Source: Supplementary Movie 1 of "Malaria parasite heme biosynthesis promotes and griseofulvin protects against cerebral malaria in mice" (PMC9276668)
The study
The authors work with Plasmodium berghei ANKA, a malaria parasite of mice. They compare normal (wild-type, WT) parasites with knockouts lacking the first (ALAS) or last (FC) enzyme of the parasite's own heme-making pathway. In red blood cells the parasite digests hemoglobin in its food vacuole and turns the released heme into hemozoin, an insoluble pigment.

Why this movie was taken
It is the WT reference; two companion movies show the ALAS and FC knockouts. It shows live red blood cells from infected mouse blood, in one panel, in grey transmitted light with a relief-like look (probably DIC; the paper does not say for the movies). No fluorescent marker is described; hemozoin is viewed directly. 100x objective, acquired at 15 frames per second; the videos were then edited, so real playback speed is uncertain. No clock or scale bar. A white arrow is drawn in the first frame; the paper does not explain it.

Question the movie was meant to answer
How much hemozoin is visible in a live red blood cell carrying a WT parasite, and how does it behave over time?

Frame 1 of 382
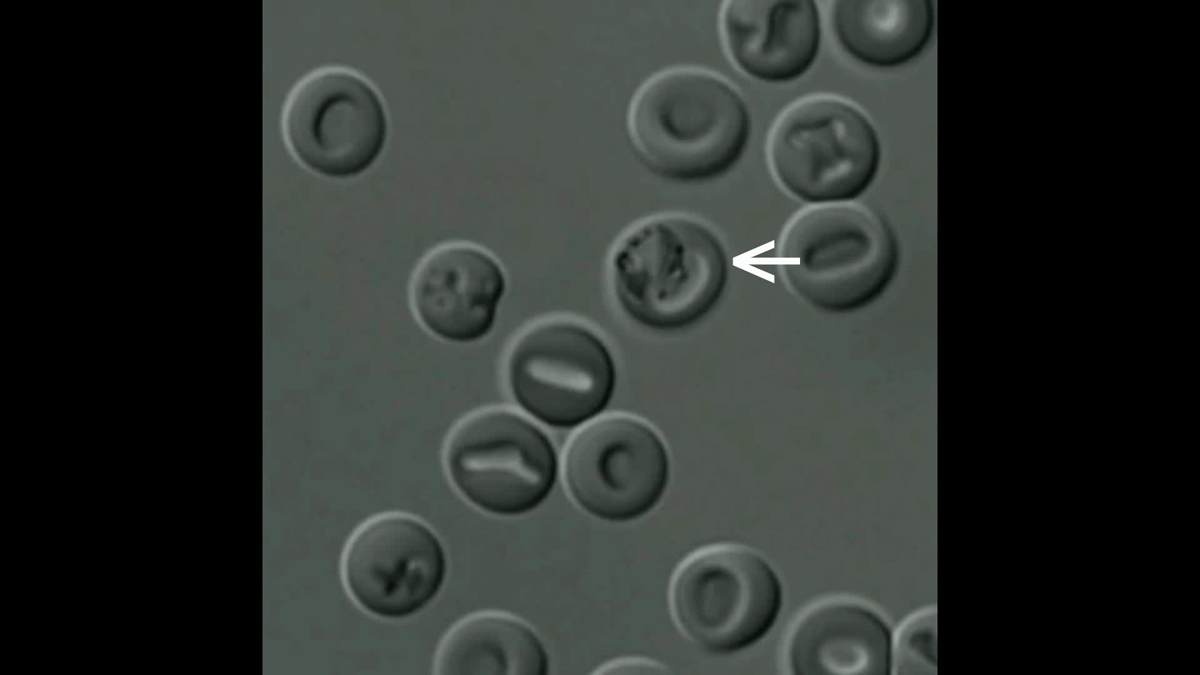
The arrowed red cell carries a Plasmodium parasite that has already digested a good deal of its host's hemoglobin. The parasite fills roughly half of the cell, and a dozen or more dark granules, most likely hemozoin, lie mainly around its margin, some clumped together. In malaria parasites generally, proteases in the acidic food vacuole break hemoglobin down for amino acids, and the toxic heme this frees is crystallised into inert hemozoin. P. berghei is known to digest hemoglobin in several small vesicles before pigment gathers in one place, which could explain the scattered granules here. The amount of pigment suggests a late trophozoite or a gametocyte, but one view cannot separate them.

The host cell is not used up: its outline is smooth and round, and part of its central dimple survives as a crescent beside the parasite. Most neighbours have plain dimples or slit-like and folded centres, variations in membrane shape without comparable granules. One notched cell has a few faint spots whose nature is unclear.

The parasite can also make heme itself, and this WT cell sets the baseline for asking whether losing ALAS or FC changes hemozoin. Whether the granules move, as free crystals in fluid vacuoles often do, needs later frames.

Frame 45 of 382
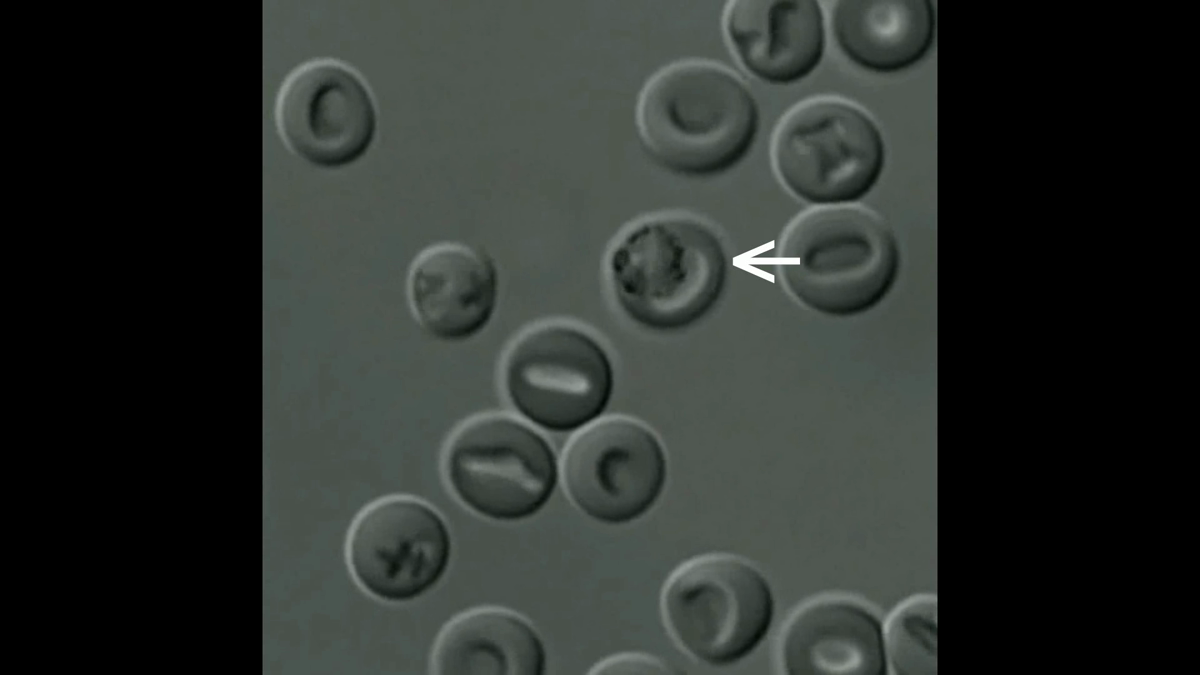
The parasite keeps its hemozoin in much the same marginal distribution, but the granules are not rigidly fixed. They now form a more continuous beaded arc around a clearer centre, and individual clumps have shifted slightly relative to one another. The host's crescent-shaped dimple has kept its position, so rotation of the whole cell is an unlikely cause, although a small focus change could add to the effect. Short shifts without long excursions would fit crystals jostled by thermal motion inside small, separate digestive vesicles, rather than roaming one large vacuole; that remains a guess. Only three of every five frames are new images, so at 15 new images per second this interval lasts about 1.8 seconds, too short for crystal growth to be seen, and the pigment load is effectively constant.

The notched neighbour loses most of its indentation late in the interval and its faint spots change pattern. It has probably tilted or rolled, though membrane relaxation is possible, and the spots remain unidentified. Other red cells drift separately and their dimples change shape, as expected of flexible, loosely settled cells.

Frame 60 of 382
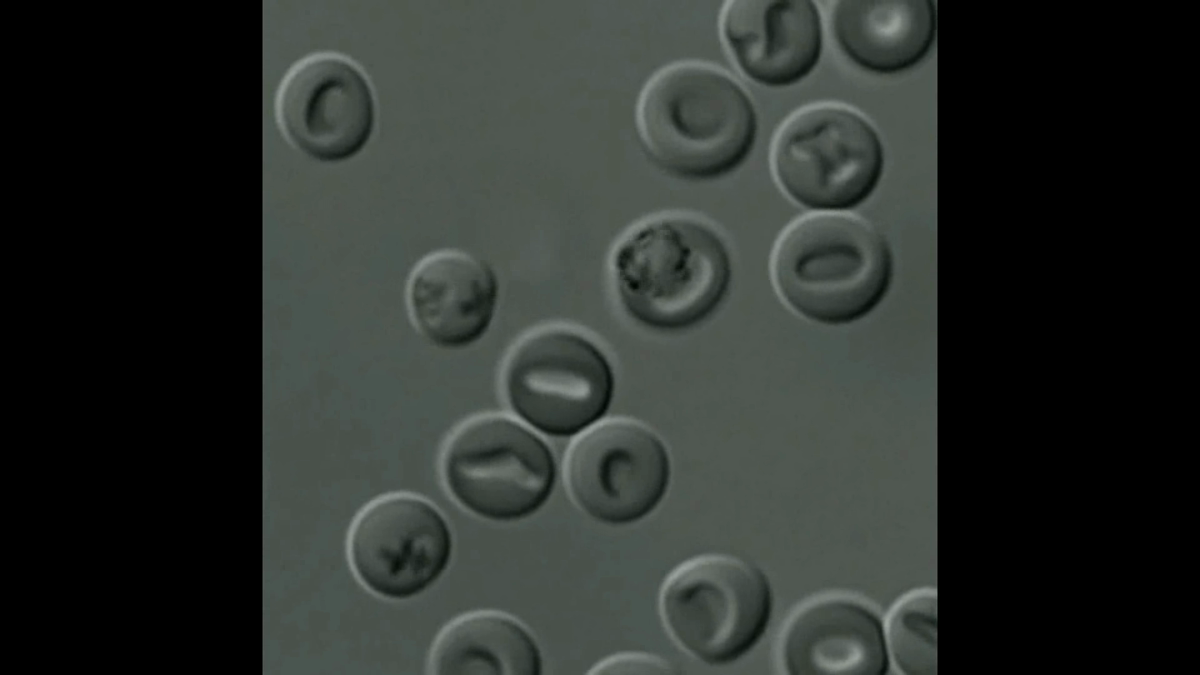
The parasite keeps its hemozoin confined: over about 0.6 seconds, at 15 new images per second, individual granules jostle without travelling across the cell. The clump at the parasite's outer edge, farthest from the dimple, loosens early into separate dark grains, which then shift only slightly. The row beside the host's dimple keeps its place, but its grains close up for a while into one unbroken bar. The dimple keeps its shape and its orientation to within a few degrees, so turning of the host cell can explain little of this, though slight defocus could still account for part of the regrouping.

This repeated short-range movement fits the earlier guess of crystals held in small separate vesicles. It would also fit crystals packed too tightly to move far, or crystals embedded in stiff cytoplasm, and transmitted light shows no vesicle membranes to decide between these. The parasite's extent and pigment load look unchanged.

The neighbouring red cells only drift a little, and the small cell's faint spots remain unidentified.

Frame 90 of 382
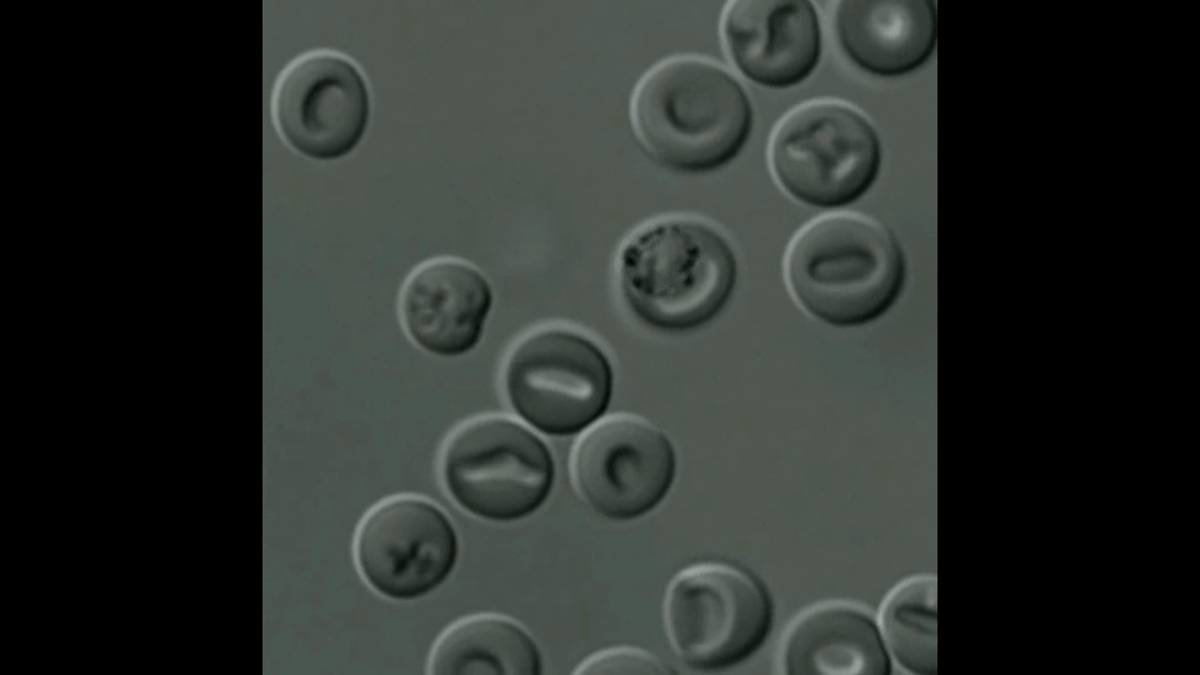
The parasite still holds its hemozoin around its margin, and the grains continue to shuffle locally. They now stand out as a broken ring of separate dark grains around a paler interior. The row beside the host's dimple opens up, with a distinct grain showing at its lower end from about midway, while the outer-edge cluster stays put. No grain visibly crosses the interior, which again argues against crystals roaming one large vacuole. Probably the parasite's central cytoplasm or nucleus keeps pigment vesicles to the periphery, but neither is resolved here. About 1.2 seconds is too short for new crystal to account for the change.

The host drifts and begins to turn: its dimple and the pigment ring both swing by about 5 degrees in the same sense. Part of the shift in the pigment is therefore the whole cell turning or tilting, and the parasite appears to be carried along with its host rather than sliding inside it.

The small neighbour regains its notch gradually, so the earlier loss was reversible. That fits a rocking cell better than lasting membrane relaxation, though a flexing membrane remains possible. Its faint spots never become dense like the parasite's pigment. The two lower cells of the cluster part from each other, suggesting loose contact.

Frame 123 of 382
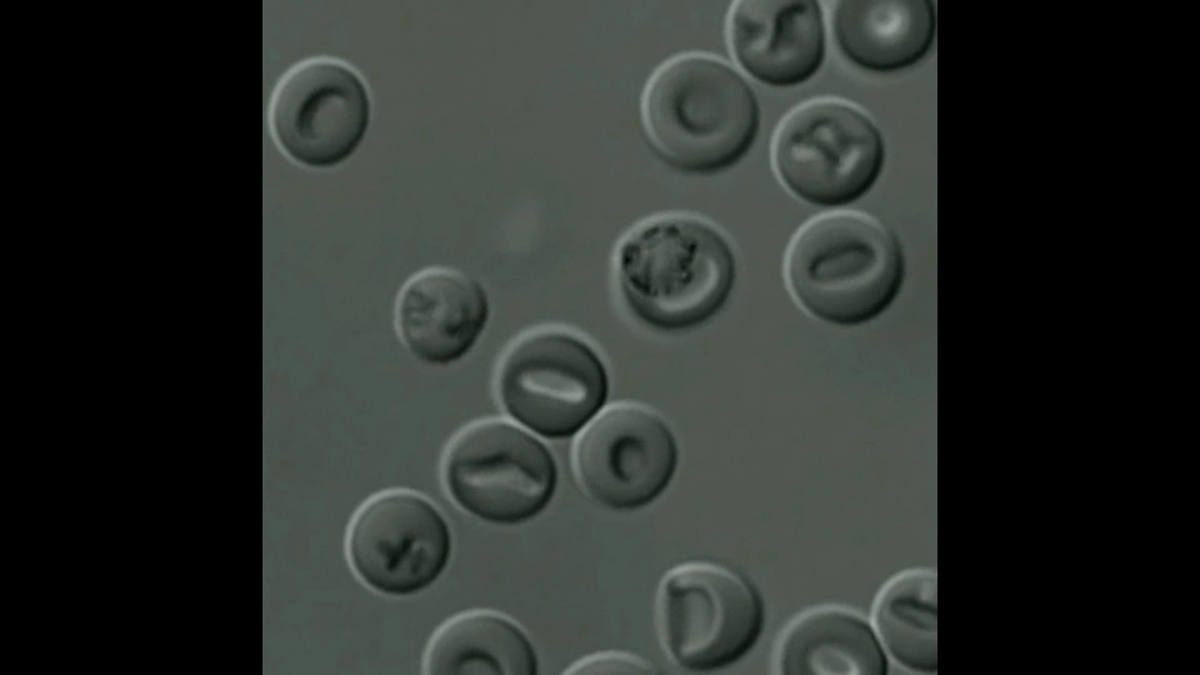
The parasite keeps its hemozoin in the same marginal ring, and the grains go on shuffling within it. The clumps at the outer edge, blocky and separate before, draw out late in the interval into a thinner, more continuous chain, while the row beside the host's dimple stays broken into distinct grains. Again no grain visibly crosses the paler interior. The dimple barely changes its angle, so turning of the host is not the cause here, though slight tilt or turning of elongated crystals could alter how the grains look. Over about 1.3 seconds this persistence further supports local confinement; it still cannot tell small vesicles from tight packing.

The small spotted neighbour flattens its notch for a second time, mostly in the first half of the interval, and its faint spots rearrange into short streaks as its edge rounds. Such a repeated, reversible change fits a cell rocking in the fluid, or a flexing membrane, better than lasting relaxation. The spots could be surface folds or small internal bodies seen from a changing angle.

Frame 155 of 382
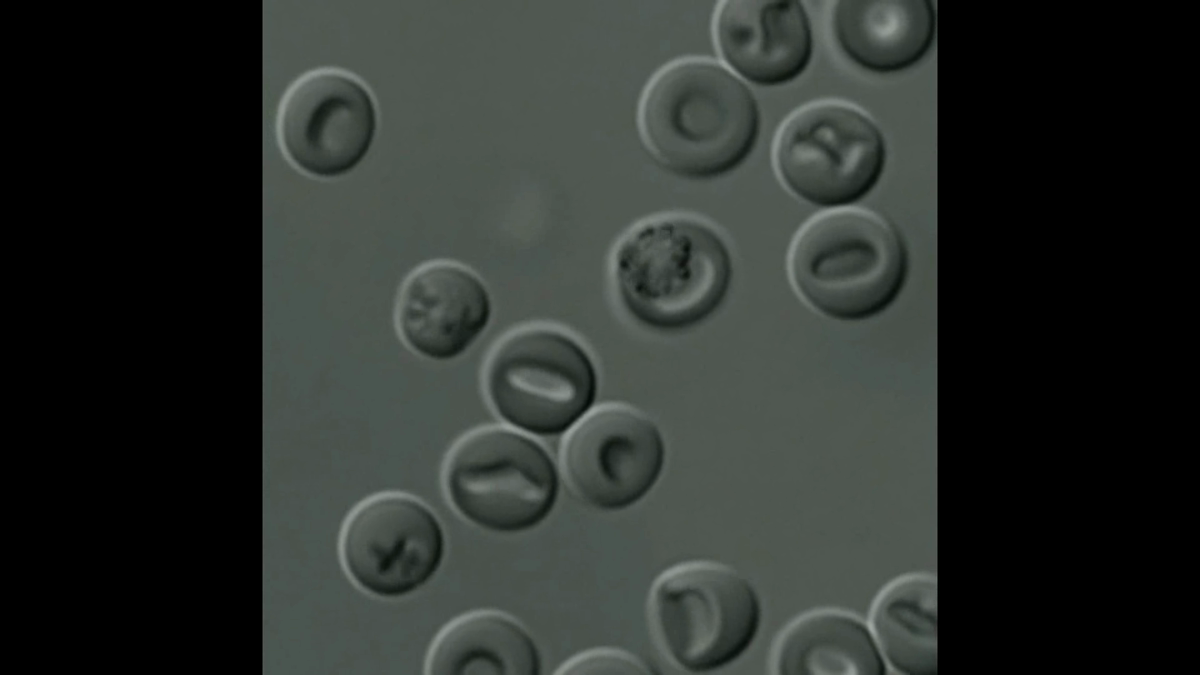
The parasite keeps its hemozoin within the same bounds while the grains rearrange again. The chain at its outer edge breaks up late into small separate grains, and the row beside the host's dimple stays dense and beaded. The interior is lightly mottled, but no more than in earlier frames, and the dark grains stay almost entirely in the outer zone. No grain can be followed across the parasite, and the reversible clumping and loosening suggests crystals that jostle without fusing. The pigment load shows no clear change, as expected over about 1.3 seconds.

The host swings back by roughly 5 degrees, dimple and pigment ring together, so the earlier turn was partly a rocking motion. That the two move as one suggests the parasite and its pigment sites are held fast relative to the host cell.

The small spotted neighbour becomes angular again, and its flattened edge has moved round the rim by 20 to 30 degrees since before this interval's start, so it is probably turning in the plane as well as rocking. In the cluster, the two lower cells drift back into contact while keeping their dimples and folds, a passive drift of flexible cells.

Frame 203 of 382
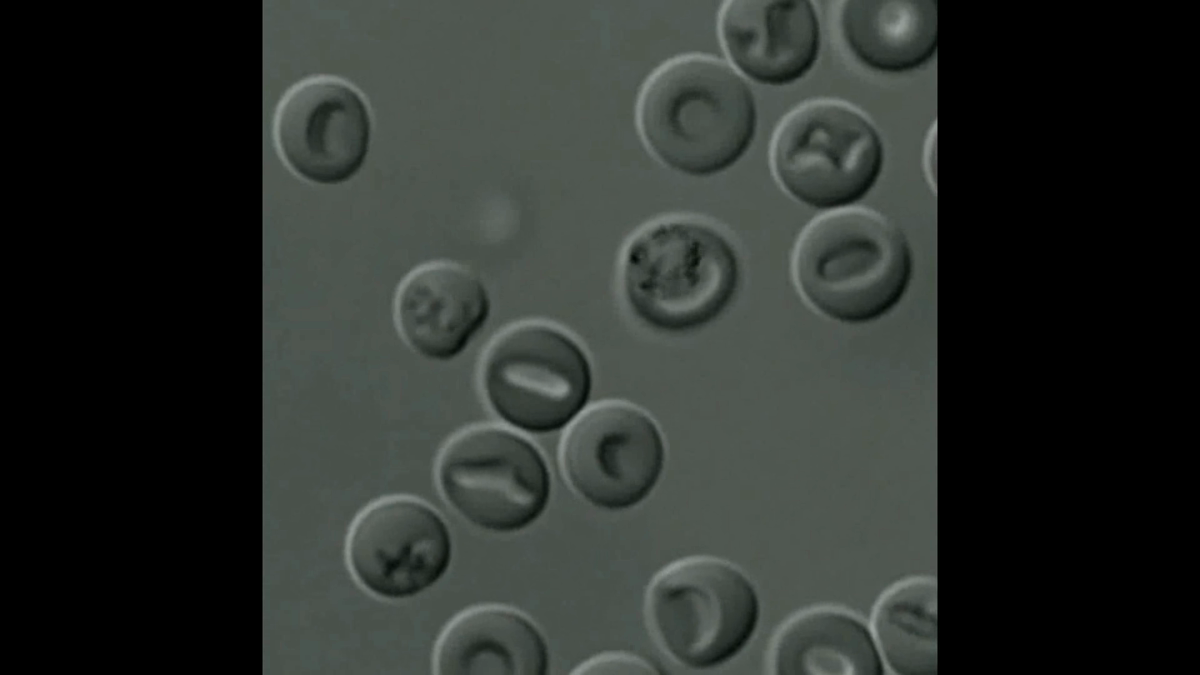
The parasite still keeps its hemozoin within its own outline while individual grains regroup. A dense dark grain now stands out at the outer edge, the pigment below it thins into scattered specks, and grains beside the host's dimple stay crowded in a short band. The host turns again by about 5 degrees, reversing its previous swing, and the pigment ring turns with the dimple. The clumps at the outer edge and beside the dimple stay at the same sites relative to the host, so most of what changes is how grains group within each site. Over about 1.9 seconds the grains neither collect into one mass nor visibly disperse into the host cytoplasm, consistent with pigment held in confined compartments.

The small spotted neighbour gradually regains its notch, and its faint spots spread into several shallow, rounded marks. Their change with the cell's attitude may mean surface relief, but rounded bodies inside a rocking cell would look similar. Among the three clustered red cells, the two lower ones drift slightly apart with their folds intact, suggesting loose contact rather than firm adhesion.

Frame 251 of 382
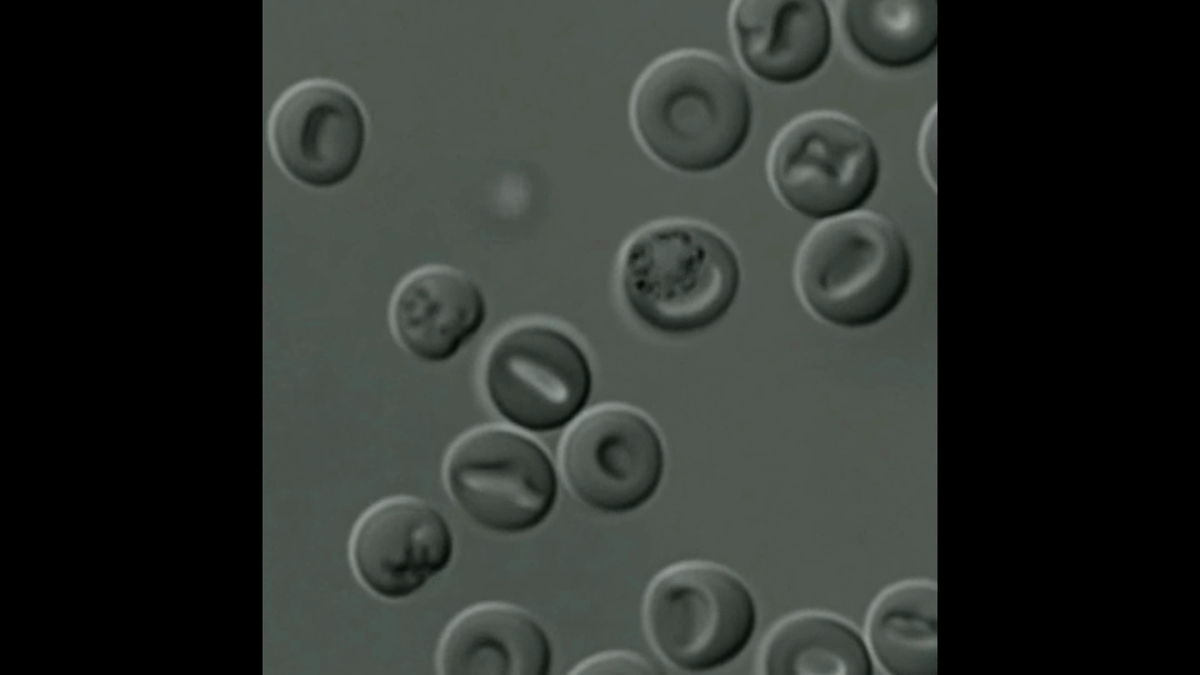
The parasite's hemozoin returns to a ring of separate grains around a paler, lightly textured interior. The crowded band beside the host's dimple loosens early as one dark grain stands out near its upper end, and the dense grain high on the outer edge gives way to several smaller ones, while another dark clump persists lower on that edge. This second opening of the ring suggests that grains regroup around a persistent layout, probably within confined vesicles. Pigment load shows no clear change over about 1.9 seconds.

Three cells turn in the plane. The infected cell's dimple and pigment ring swing further together, by about 5 to 10 degrees. The slit-centred cell of the cluster turns the same way by some 15 to 20 degrees, late, and the oval-dimpled neighbour turns the opposite way by about 40 degrees. These separate rotations fit passive drift in fluid, and the parasite again moves with its host.

The cell below the cluster with a dark folded centre develops a rim notch that wavers before deepening, as its dark patch resolves into ridges reaching the edge. That favours a membrane fold rolling into profile over pigment. The small spotted neighbour keeps its notch, which wavers only briefly.

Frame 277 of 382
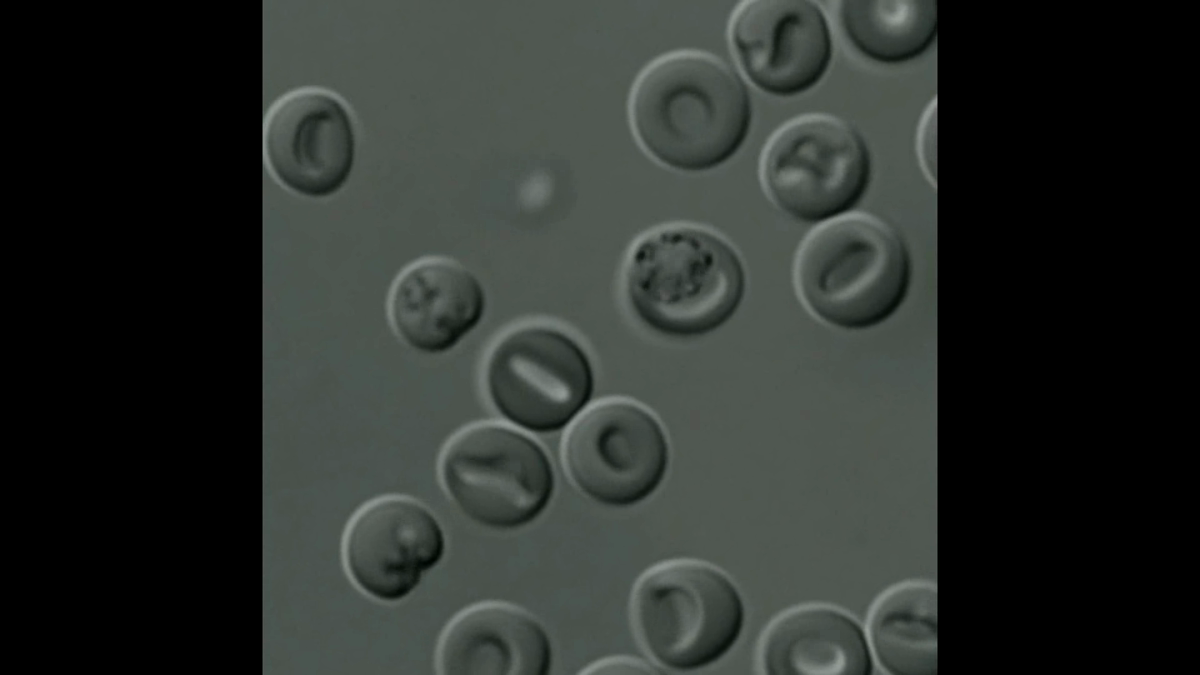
The parasite keeps its hemozoin in the same peripheral ring while the grains shuffle locally. The darkest clump now lies beside the upper end of the host's dimple, others stand along the top and upper outer edge, and those lower on the outer edge have become finer and less distinct. The ring stays open around a lightly textured interior that no grain visibly crosses, so the layout outlasts the contacts between individual grains. Dimple and ring turn together by about another 6 degrees, so the whole cell is still being carried round and its pigment sites go with it. That again fits confinement. No pigment gain is evident, nor expected, over about one second.

The cell with the folded centre keeps its rim notch, which sharpens into a cleft joined to its dark ridges, further supporting a membrane fold. The small spotted neighbour keeps its notch for most of the interval and begins to lose it only at the end, again fitting rocking or flexing. In the cluster, the lower right cell moves closer to the slit-centred one without losing its dimple, probably by passive drift.

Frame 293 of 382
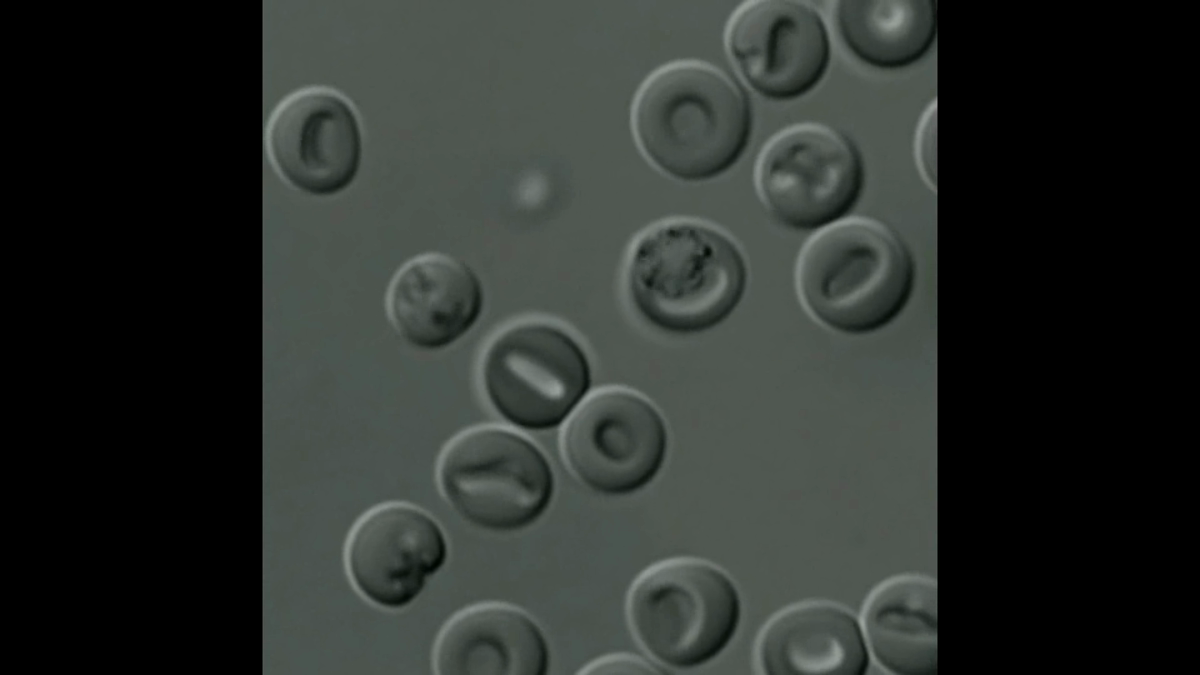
The parasite keeps its hemozoin around its margin, and only the local grouping changes. The dark clumps along the top and upper outer edge break up into smaller grains, while pigment lower on the outer edge looks more crowded. Dark grains remain beside the host's dimple, and none can be followed across the textured interior. The dimple holds its orientation here, so this fits continued jostling in confinement, although slight defocus could also make grains look finer. The interval is only about 0.6 seconds, and the pigment load looks unchanged.

The small spotted neighbour loses its notch gradually and becomes nearly round as its faint marks blur and regroup, another reversible cycle of rocking or flexing. In the cluster, the lower right cell presses closer to the slit-centred one. Their shared border looks straighter, probably because soft membranes flatten at contact, though slight overlap could look similar. The cell with the folded centre keeps its cleft, now with a more scalloped edge, as expected of a fold reaching the rim.

